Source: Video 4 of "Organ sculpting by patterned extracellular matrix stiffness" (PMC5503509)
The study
The authors ask what mechanical conditions shape the growing Drosophila egg chamber (follicle), a germline cyst enclosed by a follicle cell epithelium and an outer basement membrane. They measure stiffness, alter genes and film live follicles in culture.

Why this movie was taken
To compare whole-tissue movement of the follicle epithelium between genotypes. Four panels: WT (top left); tj>perlOE, Perlecan overexpression (top right); tj>domeDN, a dominant-negative receptor that inhibits JAK/STAT signalling (bottom left); tj>abiKD, RNAi against the actin regulator Abi, started at stage 5 (bottom right). The tj-GAL4 driver acts throughout the follicle epithelium. Red shows cell outlines; the caption does not name the marker (the methods list the dye FM4-64FX for live imaging). The printed clock runs from 00:00 to 00:16, probably hours:minutes, but the unit is not stated. Scale bar 10 µm.

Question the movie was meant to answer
Does the follicle epithelium move as a whole in each genotype, and how do the four compare?

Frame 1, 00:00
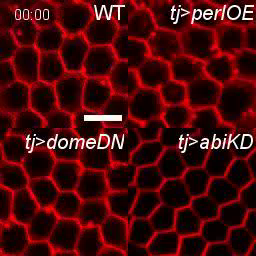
The follicle epithelium is a single layer of somatic cells wrapped around the germline cyst, with apical faces toward the germline and basal faces on a basement membrane of collagen IV, laminin and Perlecan. In other work, these cells crawl collectively across the inside of that membrane, perpendicular to the anterior-posterior axis, so the whole follicle rotates. Each cell extends leading-edge protrusions built by Arp2/3 actin under the SCAR/WAVE complex (PMC9576270), while cell junctions keep neighbours moving together. Rotation helps lay down aligned matrix fibrils, linking migration to follicle elongation.

The experiment perturbs three parts of this system: matrix composition (extra Perlecan), JAK/STAT signalling, which patterns follicle cell fates from the poles (domeDN), and the motor itself, since Abi belongs to the SCAR/WAVE complex. Rotation normally begins by stage 1 (PMC12424739), so Abi RNAi begun at stage 5 asks whether a sheet that should already be migrating still needs its motor. Whether the other two spare migration is the question.

At the start, all four epithelia are intact, with outlined cells packed as closed polygons about 8 µm across, slightly smaller in abiKD, and no gaps between neighbours. Cell sizes are more uneven with extra Perlecan than in WT, though curvature or focal depth could contribute. So any later difference in movement would not stem from a torn sheet. A single frame cannot yet show which sheets are migrating.

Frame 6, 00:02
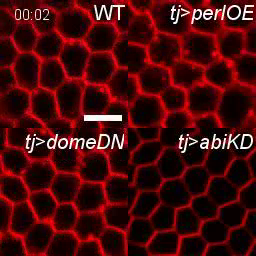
Follicle cells in WT, Perlecan-overexpressing and domeDN epithelia are migrating as cohesive sheets, while the Abi-depleted sheet stays put. Recognisable cells have advanced about 1.75 µm in WT, 1.5 µm with extra Perlecan and 3.2 µm in domeDN, moving with the same neighbours and largely unchanged shapes. That fits collective crawling, in which junctions transmit movement across the sheet, rather than cells exchanging neighbours. If the clock reads hours:minutes, these are roughly 0.75-1.6 µm/min; WT and extra Perlecan are near the 0.5-0.6 µm/min average reported for stages 6-8 (PMC5720821), and domeDN is well above it. Over mere seconds they would be implausibly fast.

In abiKD, each cell outline remains almost exactly in place, consistent with losing SCAR/WAVE-driven protrusions, though protrusions are not visible here. Neither altered matrix nor reduced JAK/STAT signalling has therefore stopped movement. The domeDN lead may reflect follicle stage or individual variation, and drift of a whole follicle in culture could contribute, so one interval cannot rank the speeds.

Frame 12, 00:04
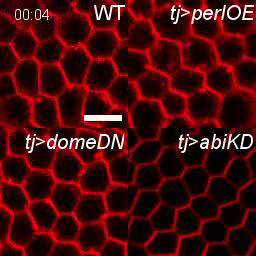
The three moving epithelia keep migrating in the same direction, so their movement is sustained rather than a brief shift. Cells advance another 1.75 µm or so in WT and 1.5 µm with extra Perlecan, the same pace as before, and 2.8 µm in domeDN, a little less than its first step. Repeated steps on one heading fit a persistent, shared migration polarity among the cells, though steady drift or rolling of a follicle could look alike.

Neighbours stay together while individual outlines bend a little: a domeDN cell becomes more pointed on its trailing side, and a wedge-shaped Perlecan-overexpressing cell becomes rounder. Junctions probably yield to small local differences in traction or tension without letting cells change places, though a slight focal shift could contribute.

The abiKD cells again hold position, strengthening the case for a lasting loss of migration rather than a pause. Their closed, well-packed outlines suggest that epithelial cohesion does not require Abi-dependent motility over this period.

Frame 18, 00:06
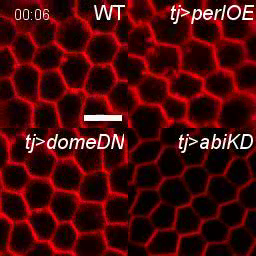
The WT, Perlecan-overexpressing and domeDN epithelia are still migrating collectively, each in its earlier direction, but all three have taken shorter steps of about 1.4, 1.2 and 2.4 µm. The WT and domeDN drops, 0.4 µm or so, exceed the 0.25 µm by which the stationary abiKD sheet appears to shift, so those two follicles have probably slowed slightly; the Perlecan drop is closer to that limit. The order among the three is unchanged. Recognisable cells keep their neighbours as they advance, so the sheets still behave as cohesive units.

The domeDN cell that had become pointed at its trailing side has now flattened there and looks squarer, and an elongated WT cell has shortened behind in the same way. A lagging rear edge that stretches and then catches up could explain this, with cortical tension restoring the outline. In the Perlecan sheet, a few edges look ragged, perhaps from membrane folds or basal protrusions coming into the optical section.

The abiKD cells remain locked in place with nearly identical outlines, so their arrest now spans three intervals.

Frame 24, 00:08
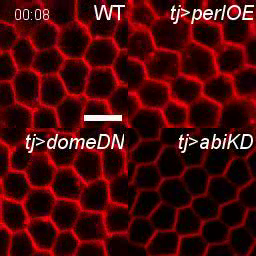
The WT, Perlecan-overexpressing and domeDN sheets have now migrated far enough to test their cohesion. Steps of about 1.2, 1.2 and 2.4 µm bring the totals to roughly 6, 5.5 and 11 µm, or about two-thirds of a cell diameter in WT and with extra Perlecan, and one and a third in domeDN. Tracked neighbours still share the same junctions, so the cells travel together rather than intercalating past one another. The Perlecan and domeDN steps match their previous ones, while the WT step is slightly shorter; all three remain below their opening pace.

In domeDN, the cell that had squared off behind is again peaked on its trailing side, so its rear edge probably fluctuates under changing tension rather than making one recovery, although focus could contribute. The ragged edges in the Perlecan sheet have largely smoothed, so they were transient, consistent with membrane folds or protrusions passing through the optical section.

The abiKD cells still show no net advance, and their junctional network remains intact.

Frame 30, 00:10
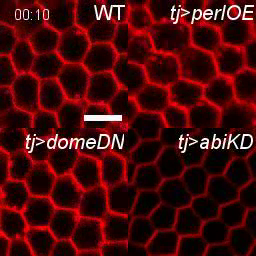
The WT, Perlecan-overexpressing and domeDN sheets keep migrating in their original directions, with no sign of reversal or stalling. Typical steps are about 1.2, 0.8 and 2.2 µm, bringing totals to roughly 7, 6 and 13 µm. Each sheet now moves a third or so less per interval than at the start, and the latest Perlecan drop is clear, so all three are slowing. Fading drive in culture, light exposure or decaying drift could each explain a decline that all three share.

In domeDN, one cell's flat trailing edge has tilted into a peak, while a nearby cell advanced slightly less than its neighbours. Both kept their neighbours, so the sheet probably absorbs uneven traction by bending shared junctions rather than exchanging contacts. In the Perlecan sheet, ragged edges and small bright spots have reappeared, so the earlier smoothing was not lasting; membrane folds, protrusions or, if the label is FM4-64FX, endocytic vesicles could explain them, though compression may contribute.

The abiKD cells still show no net advance over five intervals, with an unchanged junctional network.

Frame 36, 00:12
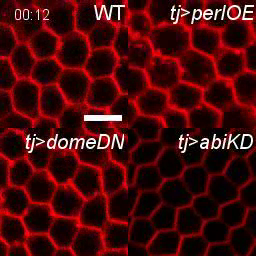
The WT, Perlecan-overexpressing and domeDN sheets are still migrating on their original headings. Steps of about 1.3, 0.9 and 2.0 µm bring the totals to roughly 8.5, 7 and 15 µm, the last close to two cell diameters. The WT step has recovered slightly, so its slowing is not a smooth decline, while domeDN's has shortened a little further. The extra-Perlecan sheet remains slowest of the moving three, perhaps because altered matrix changes traction, although one follicle cannot show that.

In domeDN, cells at one side of the field advanced only about 1.6 µm against 2.2 µm elsewhere. Four cells there also meet almost at a point, joined across a very short edge of 1-2 µm, a configuration from which neighbours could exchange. They have kept it while travelling about 2 µm, with no new contact clearly opening, so the sheet tolerates uneven advance and carries even this potentially unstable junction along without visible rearrangement.

The abiKD network shows only submicron shifts with no shared direction, consistent with small edge fluctuations or slight focal change rather than collective crawling.

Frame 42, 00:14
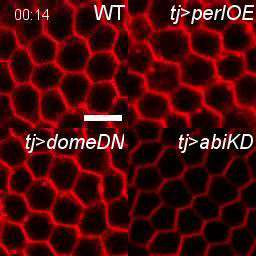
The WT, Perlecan-overexpressing and domeDN sheets are still migrating on their established headings, so their shared polarity has lasted through seven intervals. Cells advance about 1.2, 0.9 and 2.0 µm, bringing totals to roughly 9.5, 8 and 17 µm. The domeDN and Perlecan steps equal their previous ones, so their pace has held for now, below where it began, and the slight WT dip is within measurement error.

In domeDN, the four cells meeting almost at a point have travelled another 2 µm or so without clearly opening a new contact. Junctional tension there is probably balanced enough to avoid a neighbour exchange, although the short edge may be too small to resolve. A nearby cell's peaked trailing edge has flattened again, supporting repeated fluctuation at the rear rather than progressive deformation. In the Perlecan sheet, ragged edges have partly smoothed again, consistent with transient folds or protrusions, or a small focal shift.

The abiKD cells remain in place with the same neighbours, so migration has not recovered there.

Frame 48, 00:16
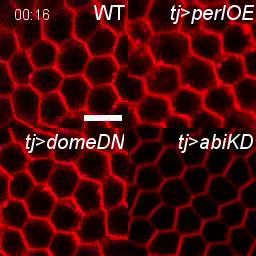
The WT, Perlecan-overexpressing and domeDN epithelia are still migrating collectively at the end. Steps of about 0.9, 0.8 and 1.8 µm bring totals to roughly 10.5, 9 and 19 µm. If the clock reads hours:minutes, mean speeds are about 0.66, 0.55 and 1.17 µm/min. The WT and domeDN steps are their smallest and the Perlecan step is among its smallest, each about half its opening size, so all three sheets have slowed over the movie without stopping.

Tracked neighbours have stayed together, and domeDN's near-fourfold junction still shows no clear exchange. One WT cell has shortened slightly along the direction of travel, perhaps because the cells behind it advanced further than those ahead. Small bright structures just inside a domeDN cell's trailing edge could be folded or internalised membrane.

The abiKD sheet has stayed in place throughout, consistent with Arp2/3-driven crawling requiring Abi; other work finds SCAR/WAVE needed both to start and to maintain this migration (PMC12424739). Any shape defect with extra Perlecan or reduced JAK/STAT signalling therefore need not reflect absent migration, although one follicle per genotype cannot establish speed differences.

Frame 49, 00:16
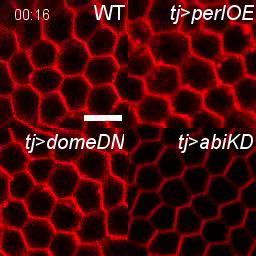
No follicle cell movement can be read from this interval. The clock still says 00:16, and every outline in all four epithelia, including the fine bright spots at the membranes, matches the previous frame, so this is almost certainly the same time point held or repeated. The stillness of the WT, Perlecan-overexpressing and domeDN sheets is therefore not evidence that migration stopped, and it cannot test whether WT was slowing.

The abiKD arrest is different in kind, because those cells held their positions across eight intervals in which the clock advanced and the other three sheets moved. The comparison stands as it did: these follicles kept migrating with extra Perlecan or reduced JAK/STAT signalling, and did not migrate with Abi depleted.

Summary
Follicle cells form one epithelial layer around the germline. In other work they crawl along the inside of the basement membrane using SCAR/WAVE- and Arp2/3-driven protrusions, while junctions keep neighbours together, so the follicle rotates.

Here the WT, Perlecan-overexpressing and domeDN sheets moved as cohesive units from 00:00 to 00:16, each on one heading. Cells advanced about 10.5, 9 and 19 µm respectively, and each sheet's steps had shrunk to about half by the end. Tracked neighbours stayed together, and a near-fourfold domeDN junction moved without a clear exchange. Edges bent and recovered, suggesting that junctions absorb uneven traction.

The abiKD cells made no net advance (under 0.5 µm), yet their sheet stayed closed. This fits Abi supplying the crawling machinery rather than cohesion. Because the RNAi began at stage 5, after rotation normally starts, it also fits a continuing need for Abi, as other work reports for SCAR/WAVE (PMC12424739). Protrusions, matrix and actin were not visible, so the mechanism is inferred. The extra frame at 00:16 was a repeat.

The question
The epithelium moves as a whole in WT, tj>perlOE and tj>domeDN, but not in tj>abiKD. The movie answers this clearly for these four follicles: every interval from 00:00 to 00:16 shows it, and comparing 00:00 with 00:04 is enough to see it. The study's caption agrees, calling Perlecan and domeDN rotation comparable to WT and abi RNAi a block.

The ranking of speeds is only partly answered. If the clock is hours:minutes, the means are about 0.66 (WT), 0.55 (perlOE) and 1.17 (domeDN) µm/min. WT and perlOE are close to the 0.5–0.6 µm/min average reported for stages 6–8 (PMC5720821); this domeDN follicle is nearly twice as fast as this WT one. There is one follicle per genotype. The fields also lack a fixed landmark and a visible anterior-posterior axis, so drift and the axis of rotation remain unchecked.

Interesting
1. All three moving sheets slowed: step size fell by 45–50% from the first interval to the last, with small rebounds on the way. It could mean fading drive in culture, light damage or decaying drift; a shared decline in three genotypes points to a common cause rather than a genotype effect. Confidence is high that steps shrank, low on the cause; test with longer films, lower light doses and a labelled basement membrane as reference.

2. The abiKD outlines stayed smooth and nearly free of bright spots, whereas the perlOE edges turned ragged and smoothed again. Basal membrane activity may accompany crawling. Confidence is low, since focal depth may differ; test with F-actin and membrane reporters at a matched basal plane. The abiKD outlines also dimmed by about a third by 00:10 and then levelled off, while the moving sheets did not dim. Bleaching of cells that never leave the field, or a focal shift, could explain this.

3. Cell sizes in perlOE stayed uneven as the cells travelled: individual large and small cells kept their areas (from under 40 to about 85 µm²), so a single focal plane at the start is a less likely explanation. Altered matrix might change cell spreading or flattening. The abiKD cells were about a fifth smaller in section than WT, so follicle stage or focal depth may differ between panels. Confidence is low; test by measuring cell area and height in many stage-matched follicles.

